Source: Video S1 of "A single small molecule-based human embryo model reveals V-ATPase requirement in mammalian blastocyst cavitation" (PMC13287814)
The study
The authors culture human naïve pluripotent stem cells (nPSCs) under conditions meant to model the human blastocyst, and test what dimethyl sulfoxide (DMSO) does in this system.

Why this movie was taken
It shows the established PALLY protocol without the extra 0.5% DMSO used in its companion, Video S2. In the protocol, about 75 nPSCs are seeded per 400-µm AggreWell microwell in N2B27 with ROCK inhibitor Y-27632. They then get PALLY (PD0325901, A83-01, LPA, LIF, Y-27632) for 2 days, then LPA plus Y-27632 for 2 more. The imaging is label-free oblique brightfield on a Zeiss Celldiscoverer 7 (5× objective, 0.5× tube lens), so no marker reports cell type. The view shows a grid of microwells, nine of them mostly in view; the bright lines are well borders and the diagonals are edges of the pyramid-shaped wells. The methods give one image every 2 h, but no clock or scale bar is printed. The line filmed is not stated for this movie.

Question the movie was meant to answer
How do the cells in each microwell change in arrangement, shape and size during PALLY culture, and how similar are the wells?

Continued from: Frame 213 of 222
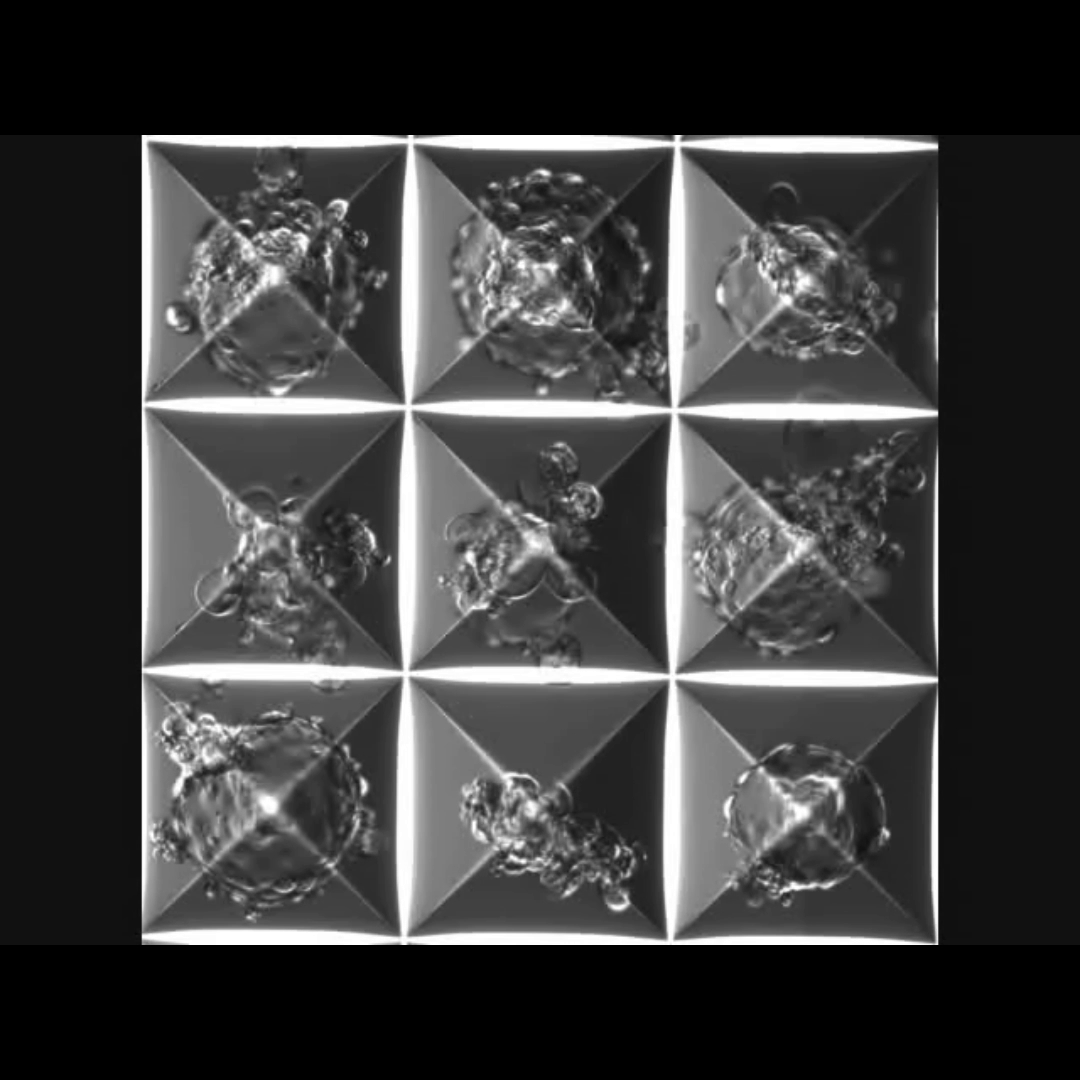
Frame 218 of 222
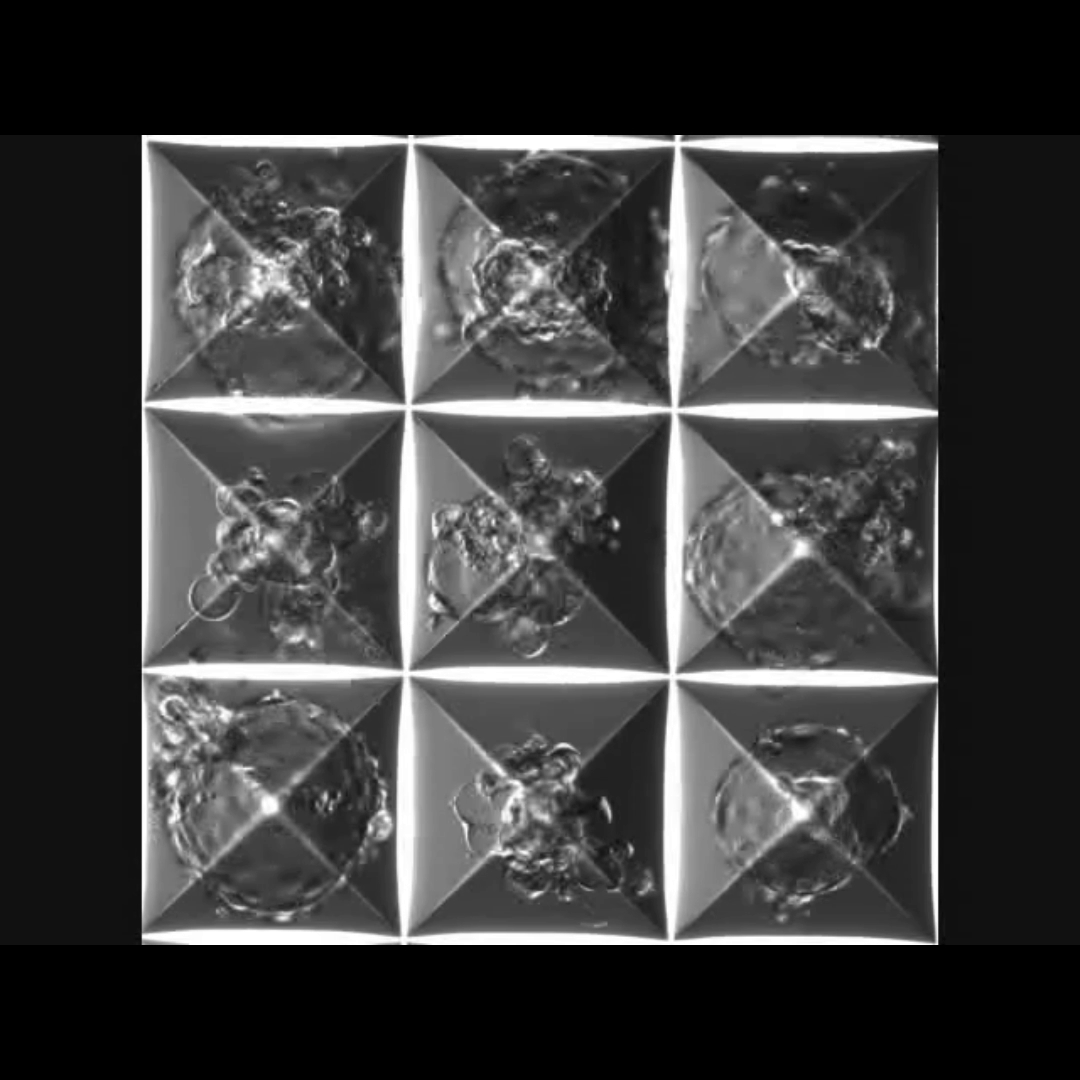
Pumping has not levelled off: the best-sealed aggregates keep inflating, in two steps probably 2 h apart with stillness between them. The lower-right one widens from about 235 to 285 µm while its wall stays closed, and the lower-left and upper-middle ones also broaden. Their clear interiors and flattened rims fit continued ion and water entry stretching a sealed epithelium, with division a minor contributor, though squashing against the slopes could exaggerate the gain.

The middle-right aggregate, earlier ragged, now shows a broad, clear compartment with granular material pushed to one side. In the upper-right well, a large, clear chamber lies beside a compact mass. That layout resembles a blastocyst, but without markers the mass cannot be called epiblast.

The middle-left vesicle stays put as its core regroups, supporting a durable seal. The central and lower-middle aggregates remain multilobed; the latter gains a thin, dented lobe, perhaps under-filled or partly collapsed. Wells are therefore converging on fluid filling, but not on architecture.

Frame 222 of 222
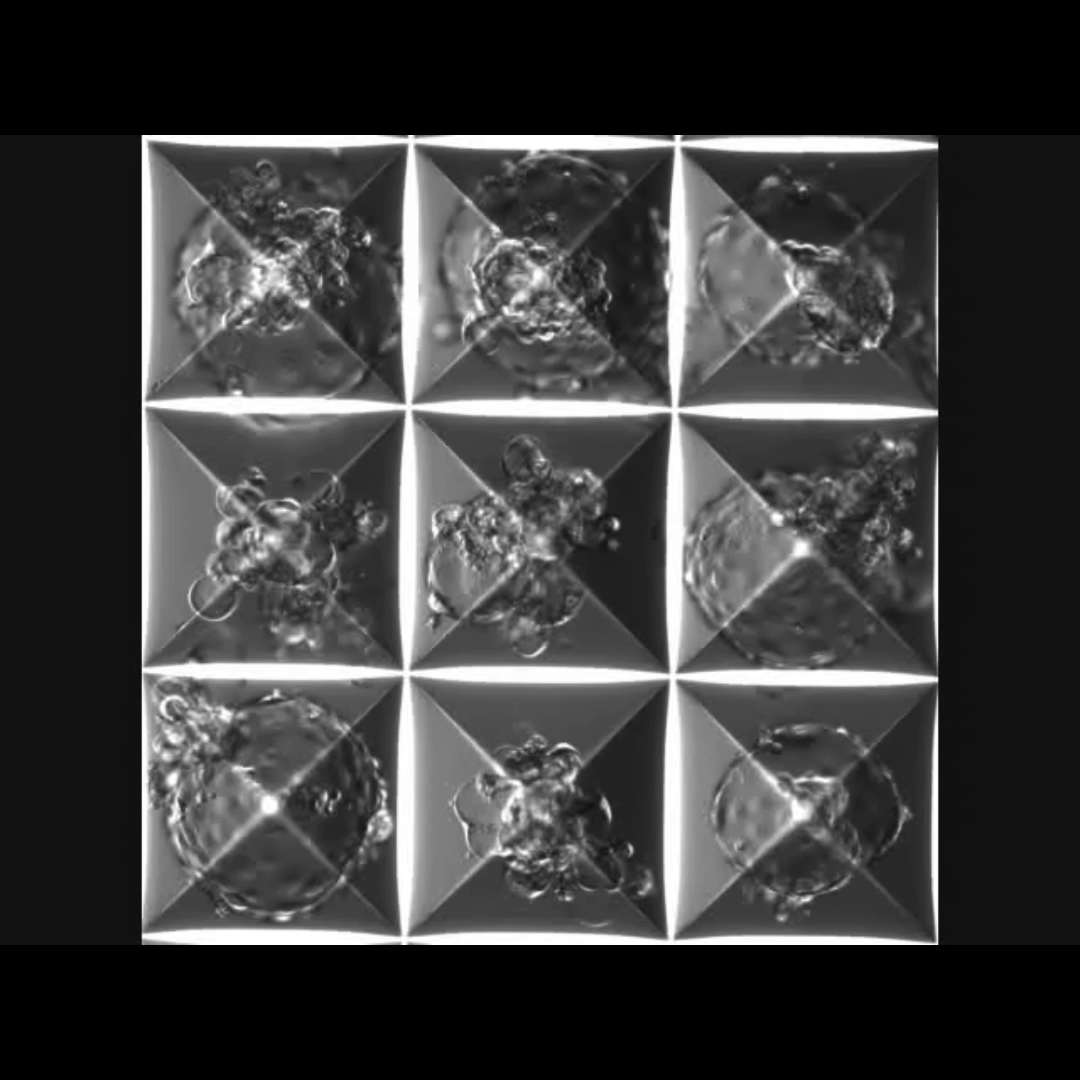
The aggregates end the movie in the arrangement they had just reached; this last stretch lies within one 2 h imaging interval, so the stillness cannot show whether seals hold or pumping has stopped. At the end, finer image detail brings out thin curved walls around the lower-middle core and the central lobes, so these clumpy aggregates are probably more hollow than they looked.

The same starting cells and medium have therefore given different architectures. The lower-left, lower-right and middle-right aggregates each have one dominant cavity, the upper-right one pairs a chamber with a compact mass, and the upper-left and upper-middle ones have broad, thin outlines around dense tissue over the pit. The middle-left, central and lower-middle ones remain clusters of separate vesicles. In other PALLY blastoids, the cavity appears to form as several smaller ones coalesce (PMC8791832), and aggregates begun from too many cells end with multiple cavities and exceed 250 µm (PMC7617227). Incomplete coalescence is therefore a likely reason for the clusters here, perhaps where cells cohered poorly before epithelial patches sealed. Cell fates, and any effect of DMSO, cannot be judged from this movie alone.

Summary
Naïve pluripotent cells must cohere, form a sealed outer epithelium and pump fluid inward to make a blastocyst-like cavity. The movie holds 47 distinct images; at one per 2 h they span about 92 h of imaging, not counting any pauses. Loose clusters about 100 µm wide (frame 1) became cohesive cores of about 95 µm by frame 30 (12 h). They then regrouped repeatedly, opening and closing (frames 59–138), probably because ROCK inhibition keeps cortical tension low, yet grew steadily to a mean of about 110 µm at 26 h and 145 µm at 56 h. Plate handling, probably for medium changes, jolted the wells at about 26, 44, 60 and 78 h (frames 60, 103, 142, 185). Which one began the LPA plus Y-27632 phase cannot be seen.

A smooth lobe suggesting trapped fluid enlarged to about 60 µm by frame 136 (56 h), and convincing clear vesicles were present by frame 174 (72 h). Fluid filling was widespread by frames 190–196 (80–82 h). The lower-right cavity then widened from about 145 to 285 µm by frame 218 (92 h), which fits sealed junctions and ion-driven water entry better than division alone. Other vesicles disappeared from view, through leakage, rotation or faint walls; cycles of inflation and deflation are known in PALLY blastoids (PMC8791832). The wells ended fluid-filled but differently built.

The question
The movie answers this clearly for overall arrangement, shape and size, but only partly for internal structure. Ragged clusters (frame 1) become irregular, mostly solid-looking aggregates (frames 94, 138), then much larger, fluid-filled structures (frames 196, 222).

The wells share this sequence but differ in timing and architecture. At frame 222 the lower-left, lower-right and middle-right aggregates have one dominant cavity. The upper-right one has a chamber beside a compact mass, and the upper-left and upper-middle ones have broad outlines around dense, lobed tissue. The middle-left, central and lower-middle ones remain multilobed. Several exceed the 150–250 µm used to define blastoids (PMC8791832). Nine wells, overlapping tissue and no markers mean that blastoid efficiency and cell fate cannot be judged. Nor can DMSO's effect: the file available as Video S2 shows these same wells throughout, so there is no comparison, and the files alone cannot confirm which condition was filmed.

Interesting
1. The lower-right aggregate was the smallest, or close to it, from about 34 to 70 h of imaging, yet formed a closed ring by frame 196 and one of the clearest single cavities. Early cohesion or a modest cell number may favour a single lumen; in other work, oversized aggregates give multiple cavities (PMC7617227). Confidence is low, from one well. Vary seeding number, track many wells and score E-cadherin continuity against cavity number.

2. Some aggregates ended as clusters of separate vesicles (middle-left, central). Other PALLY blastoids appear to merge several cavities into one (PMC8791832), so lumens here may have failed to merge, or patches sealed before they joined. I am confident of the pattern, not the cause. Image ZO-1, aPKC and F-actin in 3D with a lumen dye, and shift the timing of ROCK inhibition.

3. Clear inflation came only after about 70 h of imaging, following three probable medium changes. If one of these was the switch to LPA plus Y-27632, restored ERK or TGF-β/Nodal signalling could promote it, or the epithelium may simply need time to mature. Confidence in the late onset is moderate; its cause is a guess. Log the medium changes, shift or omit the switch, and use ouabain to test pumping.

